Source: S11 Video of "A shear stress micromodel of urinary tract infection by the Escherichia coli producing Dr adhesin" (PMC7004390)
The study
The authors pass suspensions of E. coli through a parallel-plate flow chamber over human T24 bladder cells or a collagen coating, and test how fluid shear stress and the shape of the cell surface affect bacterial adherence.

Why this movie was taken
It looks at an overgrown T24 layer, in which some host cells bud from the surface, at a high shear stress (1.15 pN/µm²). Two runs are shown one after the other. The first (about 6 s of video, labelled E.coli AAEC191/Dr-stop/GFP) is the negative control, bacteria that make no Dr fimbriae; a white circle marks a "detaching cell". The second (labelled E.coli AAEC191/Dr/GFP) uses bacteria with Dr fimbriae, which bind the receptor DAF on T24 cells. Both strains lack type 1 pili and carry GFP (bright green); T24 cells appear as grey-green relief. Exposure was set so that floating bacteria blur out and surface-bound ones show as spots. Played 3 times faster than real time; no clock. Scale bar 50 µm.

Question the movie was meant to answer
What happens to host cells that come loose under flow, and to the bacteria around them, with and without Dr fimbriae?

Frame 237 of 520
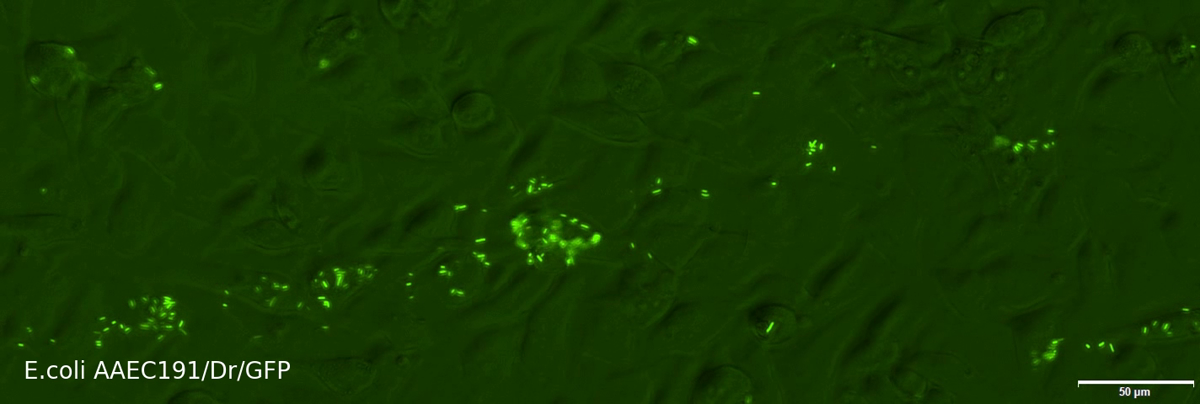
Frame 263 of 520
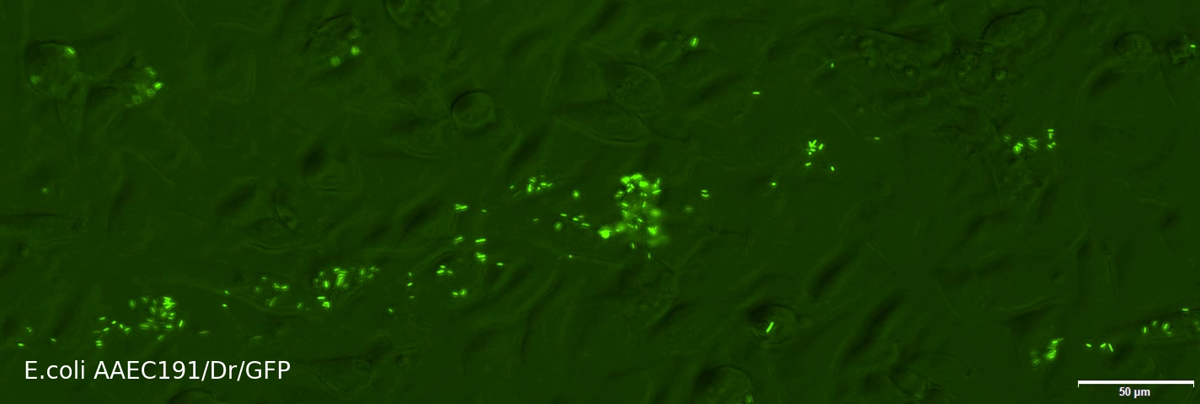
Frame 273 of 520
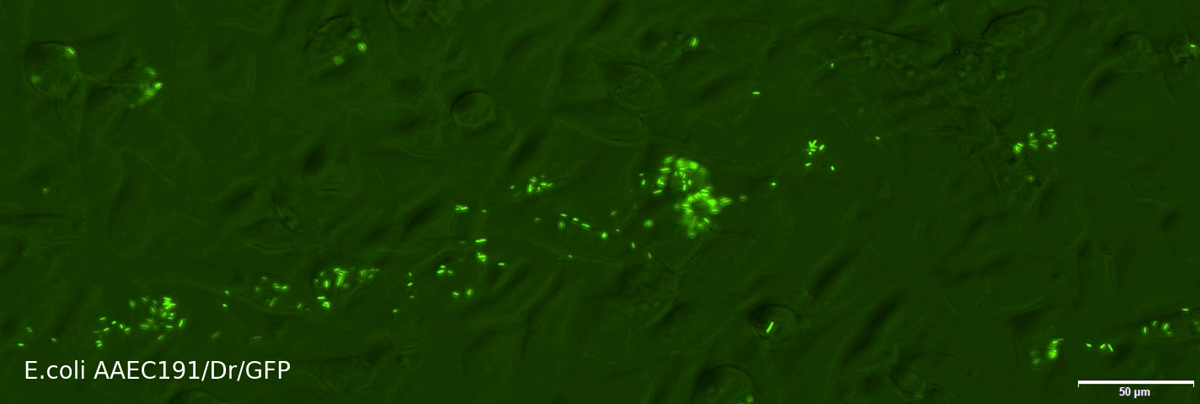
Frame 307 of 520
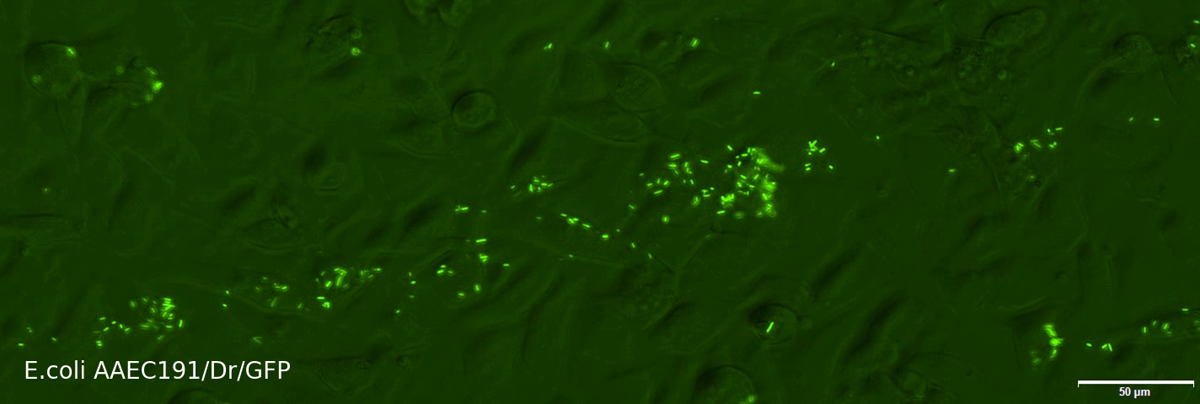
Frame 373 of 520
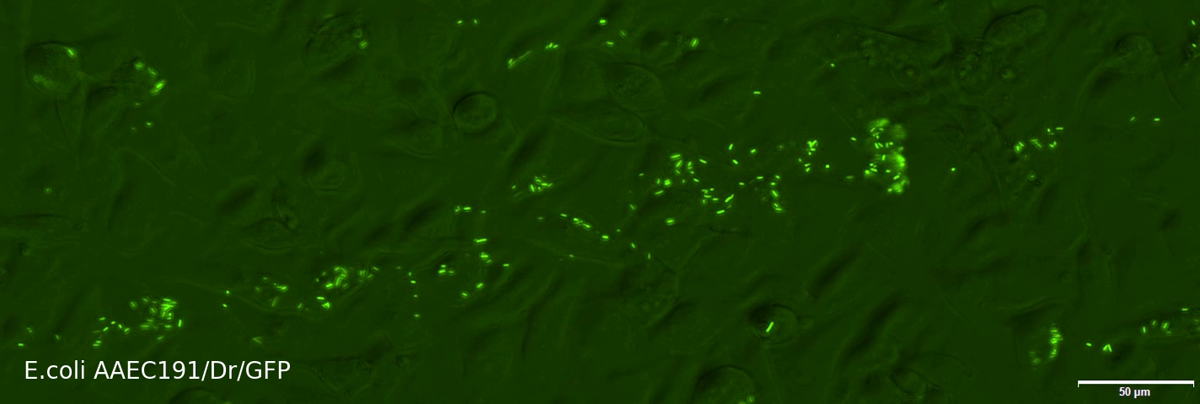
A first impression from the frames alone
A bacterium beside the seeded patch steps downstream and stops against a resident bacterium, forming a lasting V-shaped pair. Seen: a rod lies at the patch edge (223-237). A similar rod is then progressively farther downstream (252, 263, 267, 273, 282). By 297-307 it reaches a faint rod that was already there, and the two form a V that keeps its place to the end. I estimate about 25 µm in roughly 45 frames, near 0.8 µm/s if a frame is about 0.75 s. Earlier signals used the same lane: one moved through at 104-134, and others were there at 178-187, one of which stopped at this spot. Inference: deposits are not a dead end, because members can walk off and nucleate a new group, and certain spots or neighbours act as repeated catch points. Identity between sampled frames is not proven.

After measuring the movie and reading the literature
A sliding bacterium stops against one already stuck
In one event, a bacterium slid about 30 µm over bladder cells in flowing liquid and stopped for good as it met a bacterium already stuck there, but it was a recent arrival passing through the older group, and we cannot tell whether the neighbour or the spot stopped it.

The wider claim failed its main test. If bacteria already fixed to host cells catch sliding ones, new arrests should touch residents more often than the bacteria's own paths predict. In the second movie, S10, 12 of 29 arrests touched a resident against 9.0 expected, and 7 of 23 against 6.7 without clump-mates. An earlier excess over random placement was therefore an effect of where bacteria travel. In this movie the score stayed high, 18 of 51 against 7.8, but inspection showed that many of the 18 were blurred blobs or brief pauses, and I do not use it.

The single event is real. One rod leaves the edge of the oldest patch and is found in every frame from 220 to 311. It slides 31 µm between frames 238 and 302, speeding up from about 0.4 to 0.8 µm/s, meets a faint rod already in place, flips over it and drops to 0.01 µm/s. The V-shaped pair then moves about 0.2 µm to the end. Drift, splices and swapped identities do not explain it.

Its history differs from the first reading. The rod appears at about frame 176, after a bright clump swept through the patch, and rests there about 30 s before leaving. Seven of eight bacteria present at frame 110 could still be followed at 510. A newcomer paused in the deposit; no settled member was seen to leave. One pair formed and no group grew from it.

What stopped the rod is untested. With the resident present, one bacterium was held about 36 s and escaped, and the focal rod stayed: one of two. Before it, one mover slowed and passed, and the resident itself stopped: also one of two. A dim feature was there beforehand. The spot may matter as much as the neighbour; I put a contribution from the neighbour at about 50%. One pile-up on a lone rod in S10 is an example, not evidence of a rule.

The paper already reports slipping followed by firm binding, and its figure of this movie shows the deposits. Arrivals collecting at fixed cells are known in Acinetobacter and Candida. What remains new is one well-tracked slide ending on contact. Counting captures at many spots before and after a resident lands would decide its cause.

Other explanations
(1) Sticky or raised spot on the host surface, the neighbour incidental: about 40%. For: first resident stopped there unaided, 104-112 mover slowed there, dim feature. Against: that mover passed; the focal rod stopped exactly on contact. (2) Chance firm binding by the ordinary slip-then-bind route: about 10%. For: the paper reports it and S10 shows no excess of contact. Against: abrupt stop from peak speed, whereas many published traces level off. (3) Different rods along the lane: excluded by the gap-free track. (4) Drift, splice or focus artefact: excluded for this event. (5) On origin, separately: a settled patch member walking off, about 10%; the rod appears at about 176 after the clump.

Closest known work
Nearest: PMC7004390 (source, opened): same slipping and later firm binding; left as new is only one example of a slide ending on contact with a resident, at 1.15 pN/µm². PMC10117878 (passages opened): uropathogenic E. coli rolling, bound, abruptly attaching and detaching on renal cells under flow; groups grow by division. PMC5974025 (passages opened): Acinetobacter Tol 5 clumps stack behind stuck clumps, by self-clumping and a rear vortex. PMC6707306 (passages opened): Candida roll, then adhere; cell-cell adhesion is on average half of adhesion events. PMC13608002 (passages opened): Dr+ pellets less cohesive. PMC1855705 not available. Cooperative deposition of streptococci: recalled, unchecked.

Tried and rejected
First kymograph, spoiled by the label, remade. First S10 detector counted shifting residents; replaced. Random placement over the lane gave 12 of 29 against 4.9 in S10 (P = 0.0014) and 18 of 51 against 5.9 in S11 (P = 5e-5); drawing positions from observed traffic removed the S10 excess (12 against 9.0, P = 0.14; 7 of 23 against 6.7, P = 0.54, without clump-mates) and left S11 at 18 of 51 against 7.8 and 17 of 43 against 6.6. Inspection of the S11 events showed that many are not arrests, so those counts are rejected too. The S10 events were not inspected one by one. Seeded-member origin rejected on back-tracking. The control run is 24 frames with 0 bright spots, too short and empty to test arrest.

